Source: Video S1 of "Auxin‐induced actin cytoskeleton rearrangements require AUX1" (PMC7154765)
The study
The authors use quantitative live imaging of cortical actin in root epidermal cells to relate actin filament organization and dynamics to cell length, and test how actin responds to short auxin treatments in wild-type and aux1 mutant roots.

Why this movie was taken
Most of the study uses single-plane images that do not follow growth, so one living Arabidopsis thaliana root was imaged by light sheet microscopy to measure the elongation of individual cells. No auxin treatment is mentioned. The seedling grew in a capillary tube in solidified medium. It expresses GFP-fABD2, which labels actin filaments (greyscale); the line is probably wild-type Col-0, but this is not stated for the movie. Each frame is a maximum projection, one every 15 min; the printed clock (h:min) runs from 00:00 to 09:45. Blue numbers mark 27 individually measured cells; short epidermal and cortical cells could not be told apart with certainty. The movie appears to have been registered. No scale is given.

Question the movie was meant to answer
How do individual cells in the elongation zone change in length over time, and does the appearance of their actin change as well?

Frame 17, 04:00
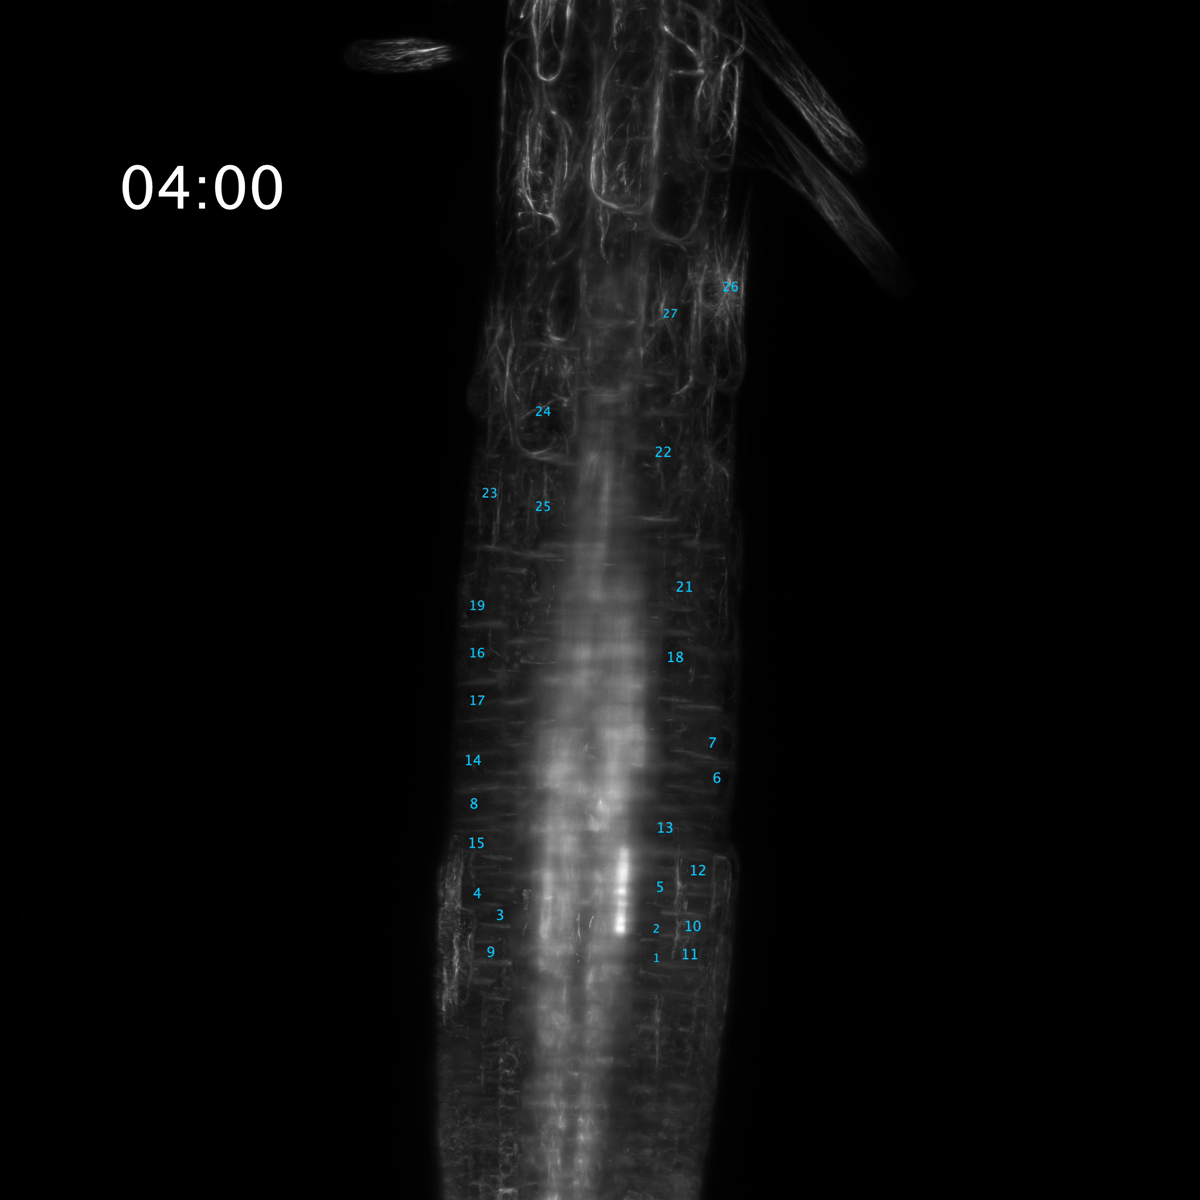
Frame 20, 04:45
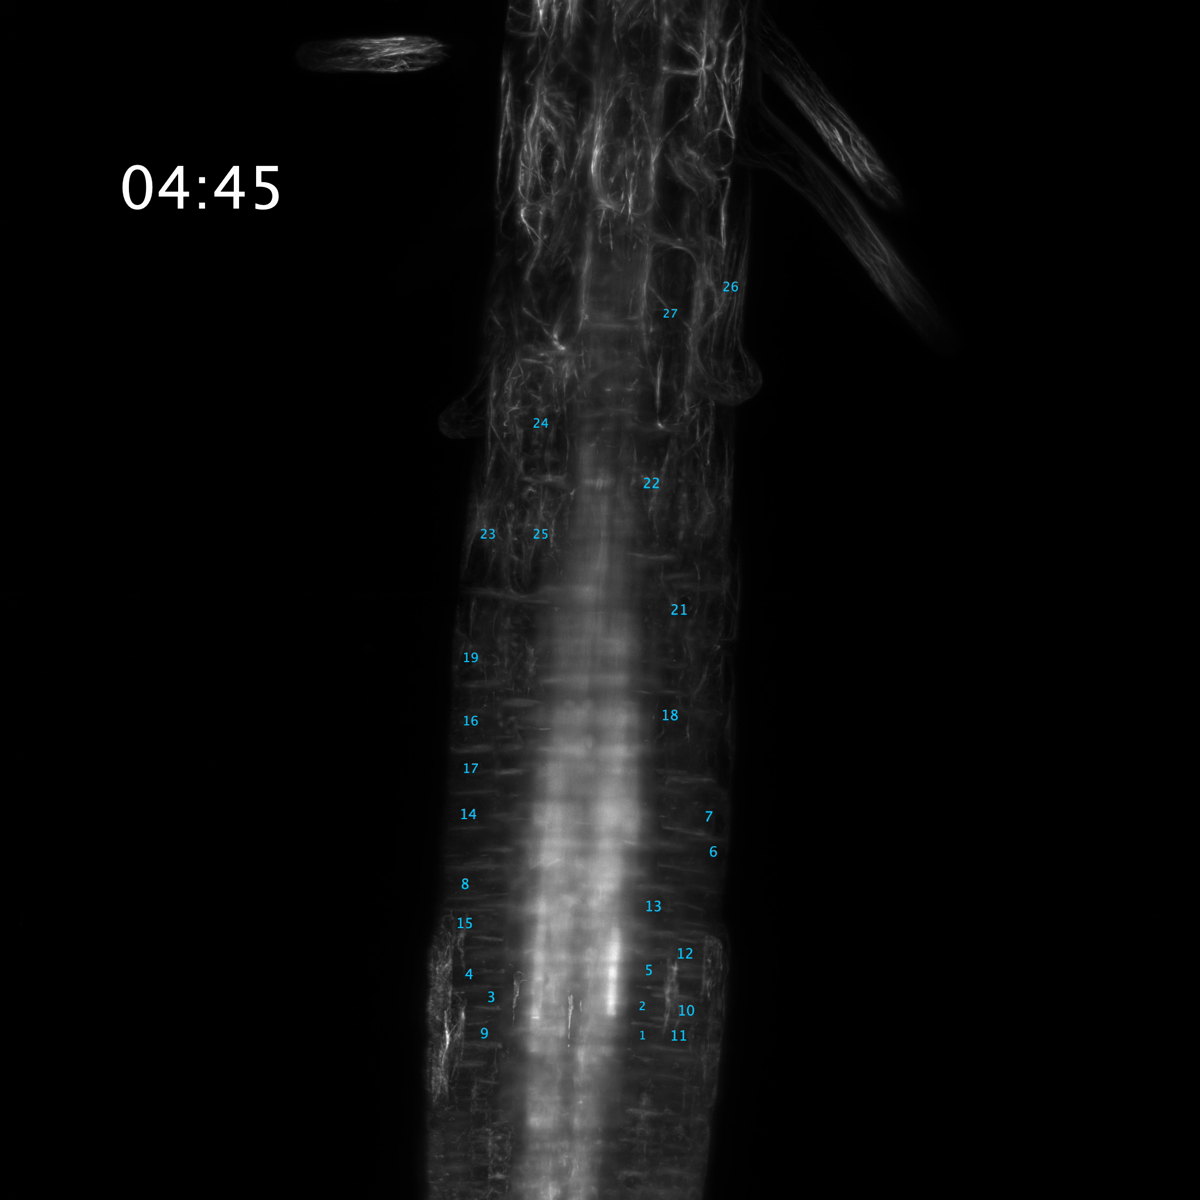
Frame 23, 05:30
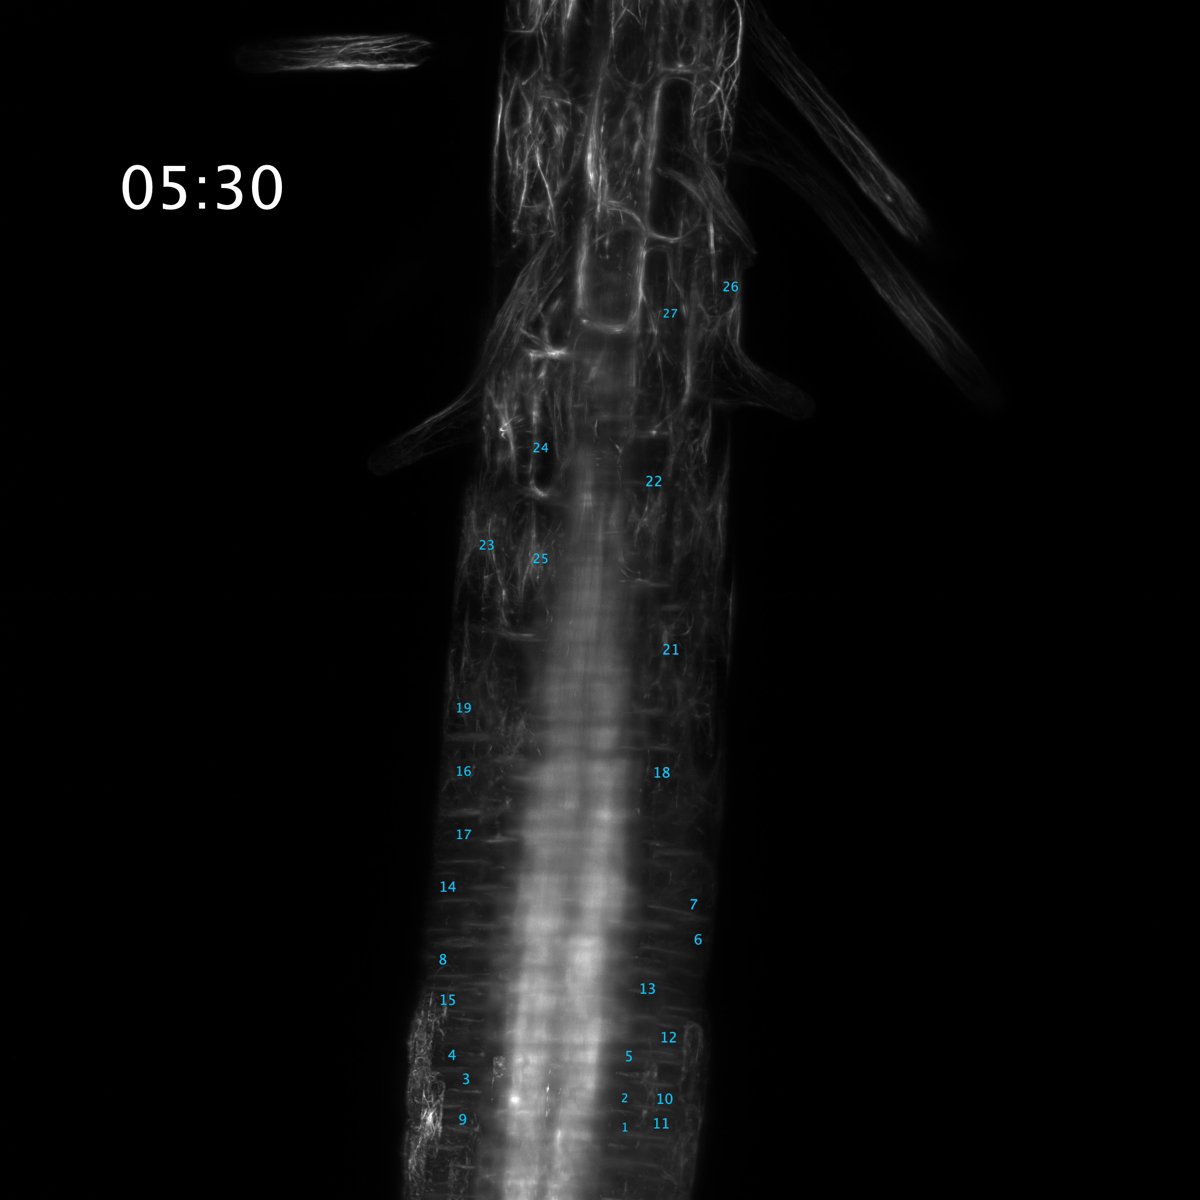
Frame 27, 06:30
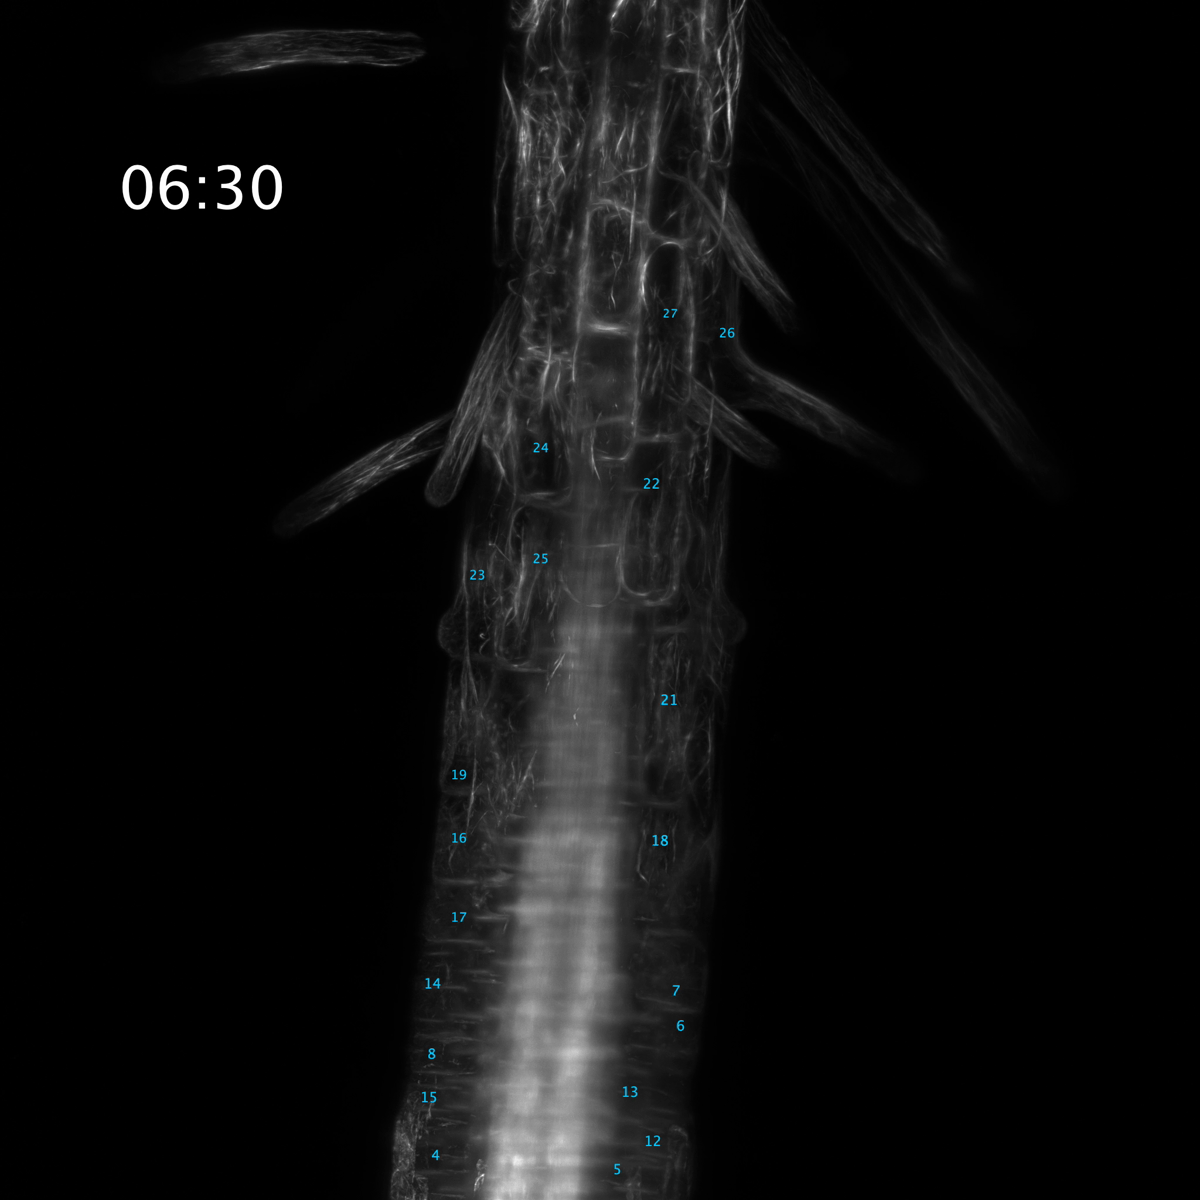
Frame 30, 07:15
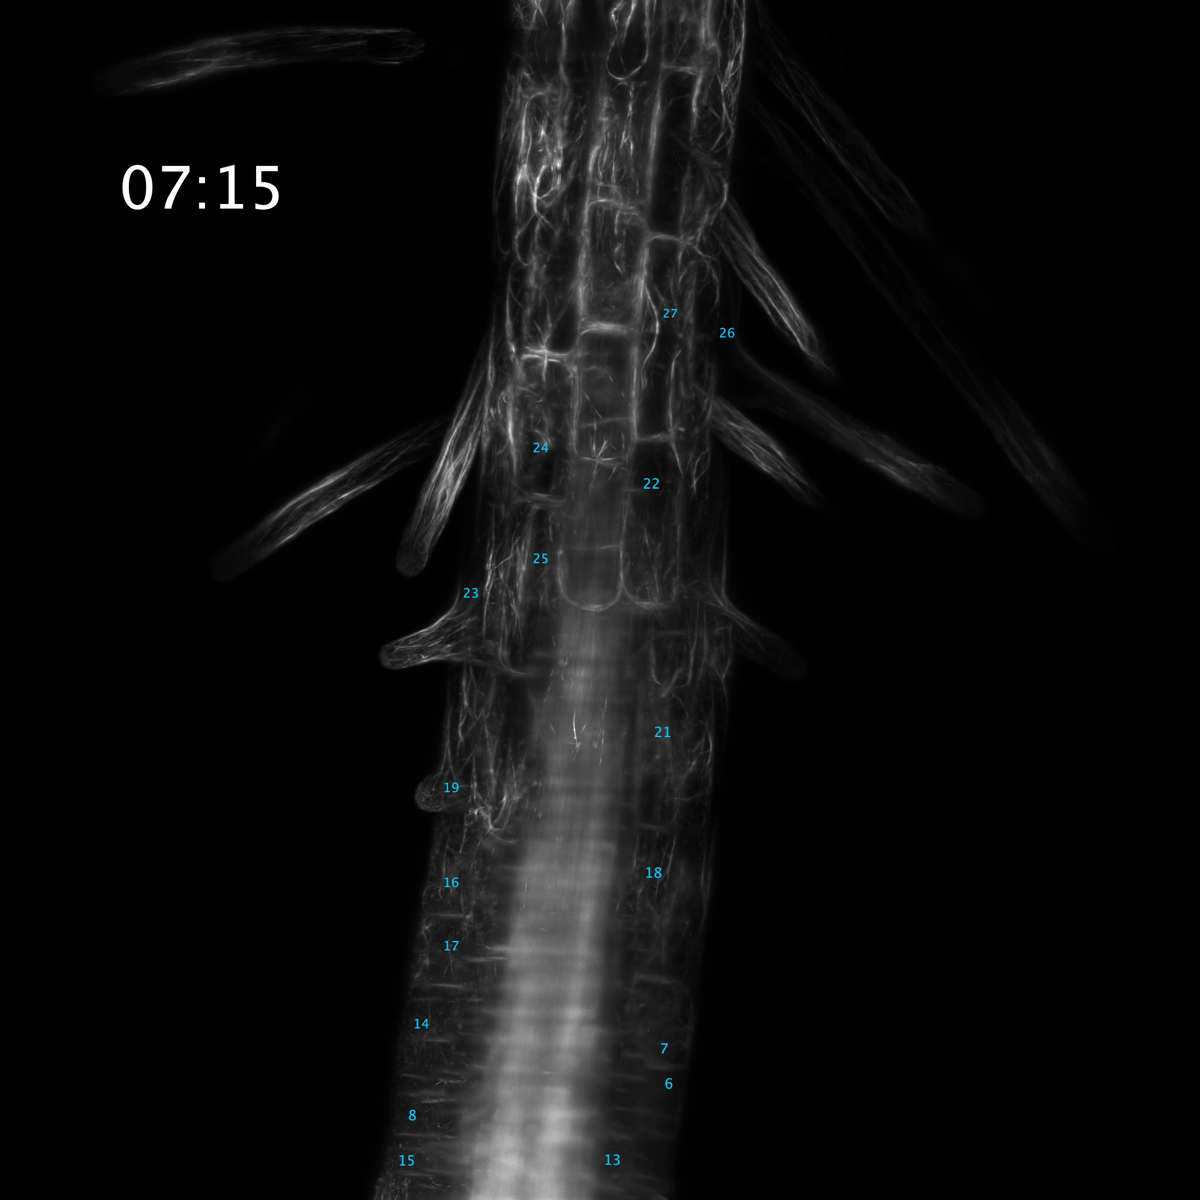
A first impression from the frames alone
Star-like actin gathers near mid-cell before the hair bulges at the tipward end. In at least four hair-forming flank cells, F-actin gathers into a radiating focus before or as the outer wall bulges. Examples are cell 26 at 04:00 (dome by 04:15), the cell between 18 and 7 at 07:30-08:00 (bulge by 09:15) and the cell beside 17, faint at 08:30 and intense at 09:00 (bulge by 09:15). In the last two, the focus lies nearer mid-cell and the bulge forms tipward of it, so the focus does not simply mark the outgrowth site. The lead time varies from about one frame to more than an hour. The foci may be perinuclear actin, with strands tethering or moving the nucleus as axial growth ends. F-actin is known to act in nuclear movement during hair development, but the nucleus is not labelled here. A visible actin state that predicts hair emergence would be useful, and the background does not mention one.

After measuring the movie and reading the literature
Actin stars mid-cell before some root hairs bulge
In five of eight hair-forming cells in one root, actin filaments gathered into a star before or just as the wall bulged; in four of the five it lay near mid-cell, and it may be actin around the nucleus, which was not labelled.

Root hairs begin as a bulge at the tipward end of a hair-forming cell. The first reader saw actin gather into a star before the bulge, nearer mid-cell than the outgrowth, and suggested that it surrounds the nucleus. That suggestion cannot be tested here: no nucleus is labelled and depth is lost in projection. An automatic test of whether stars favour hair cells also came out null (p=0.74, n=8), although the detector confuses stars with end walls.

The stars themselves are real. In views without the printed numbers, filaments converge on bright points. Of eight cells with a hair in profile, five show a clear star before or with the bulge: 26, 20, the cell between 18 and 7, the cell at label 17, and an unnumbered left cell. Cells 16, 19 and 23 are doubtful. In four of the five the star lies about 0.37-0.56 of the estimated cell length from the tipward end, so it does not mark the hair site; cell 20 was unstable. Timing is loose: about 90 min ahead in cell 20 and the cell between 18 and 7, but in cell 26 the frame-17 star coincides with a rising bulge.

Evidence on specificity is mixed. Shuffled strips scored with identity hidden gave 5 of 8 hair cells against 0 of 8 neighbouring strips (p=0.026), but I had seen the cells and the inner strips are dimmer. Six numbered cells without a visible hair showed no clear mid-cell star and one weak focus, scored unmasked. Against this, clear stars occur in unnumbered neighbours without visible hairs and in a file already bearing a hair. Prediction of hair emergence is not shown.

Actin around the nucleus is the best guess. Published imaging places the nucleus at the cell centre before initiation; F-actin later moves it to the hair site, where it arrives after the bulge appears. General bundling and overlapping cables remain alternatives.

The source paper does not mention stars in the passages read. Fig. S11, the only figure of this movie, shows the focus at cell 17 without comment. The nearest opened paper labels nuclei, not actin; what remains new is the picture of transient stars in five cells of one root. A 2026 paper titled as describing distinct actin networks guiding nuclear migration before hair formation could not be opened and may already show them. I rate this a new case of a known kind, of modest interest.

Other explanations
1. General bundling as cells mature, without special meaning for hairs, about 25%. For: stars in neighbours without visible hairs and after a bulge, no detector excess, and the paper says arrays become more bundled and longitudinal as cells elongate. Against: 5/8 vs 0/8 in masked scoring, no clear star in six numbered cells without visible hairs, mid-cell position.
2. Projection overlap of cables at different depths or in adjacent cells, about 15%. For: depth is lost, two stars lie close together at frame 31, foci lie 10-15 um inside the edge. Against: bright cores with many short rays.
3. A distinct actin organiser that predicts hair emergence, about 5%. For: seen before or with the bulge in five cells. Against: variable lead, 3 of 8 hair cells without a clear star, stars elsewhere.
4. Printed labels or splicing: excluded as the cause by the red-channel views and continuous frames.

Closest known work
PMC13596882 (opened), nearest opened: Arabidopsis hair-cell nuclei move from the cell centre to the inner membrane, then toward the hair site; the second step is F-actin dependent and nuclei arrive after bulging. Same cell type, stage and 15 min sampling; nuclei are labelled, not actin. Left as new: only the picture of transient actin stars near mid-cell in five cells.
PMC13152013, "Two-step, long-distance nuclear migration guided by distinct actin networks prior to plant root hair formation": tried, not in the open collection; known from its title and the summary in PMC13596882. It may already show these stars.
PMC4299142 (opened): GFP-FABD, ABD2, Lifeact and phallacidin show filaments near the hair site before bulging and a dense network in the bulge, without particular enrichment or a basal-apical difference. No mid-cell star in the passages read.
PMC7496891 (opened): review, F-actin accumulates at the future hair site; a different place.
PMC5767290, Nakamura 2018, polar nuclear migration in hair cells: not opened, reference only.

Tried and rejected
First radial detector: dominated by clock digits, then end-wall junctions, no radial excess over tangential. Core-plus-ray detector: still favours end walls, no hair-versus-neighbour difference. Label artefact rejected in the red channel. Exclusivity to hair cells rejected by counterexamples. A strict lead for cell 26 at frame 17 rejected by the outline. The outline measure was too noisy to date the bulge of cell 20. PMC13152013 could not be opened.

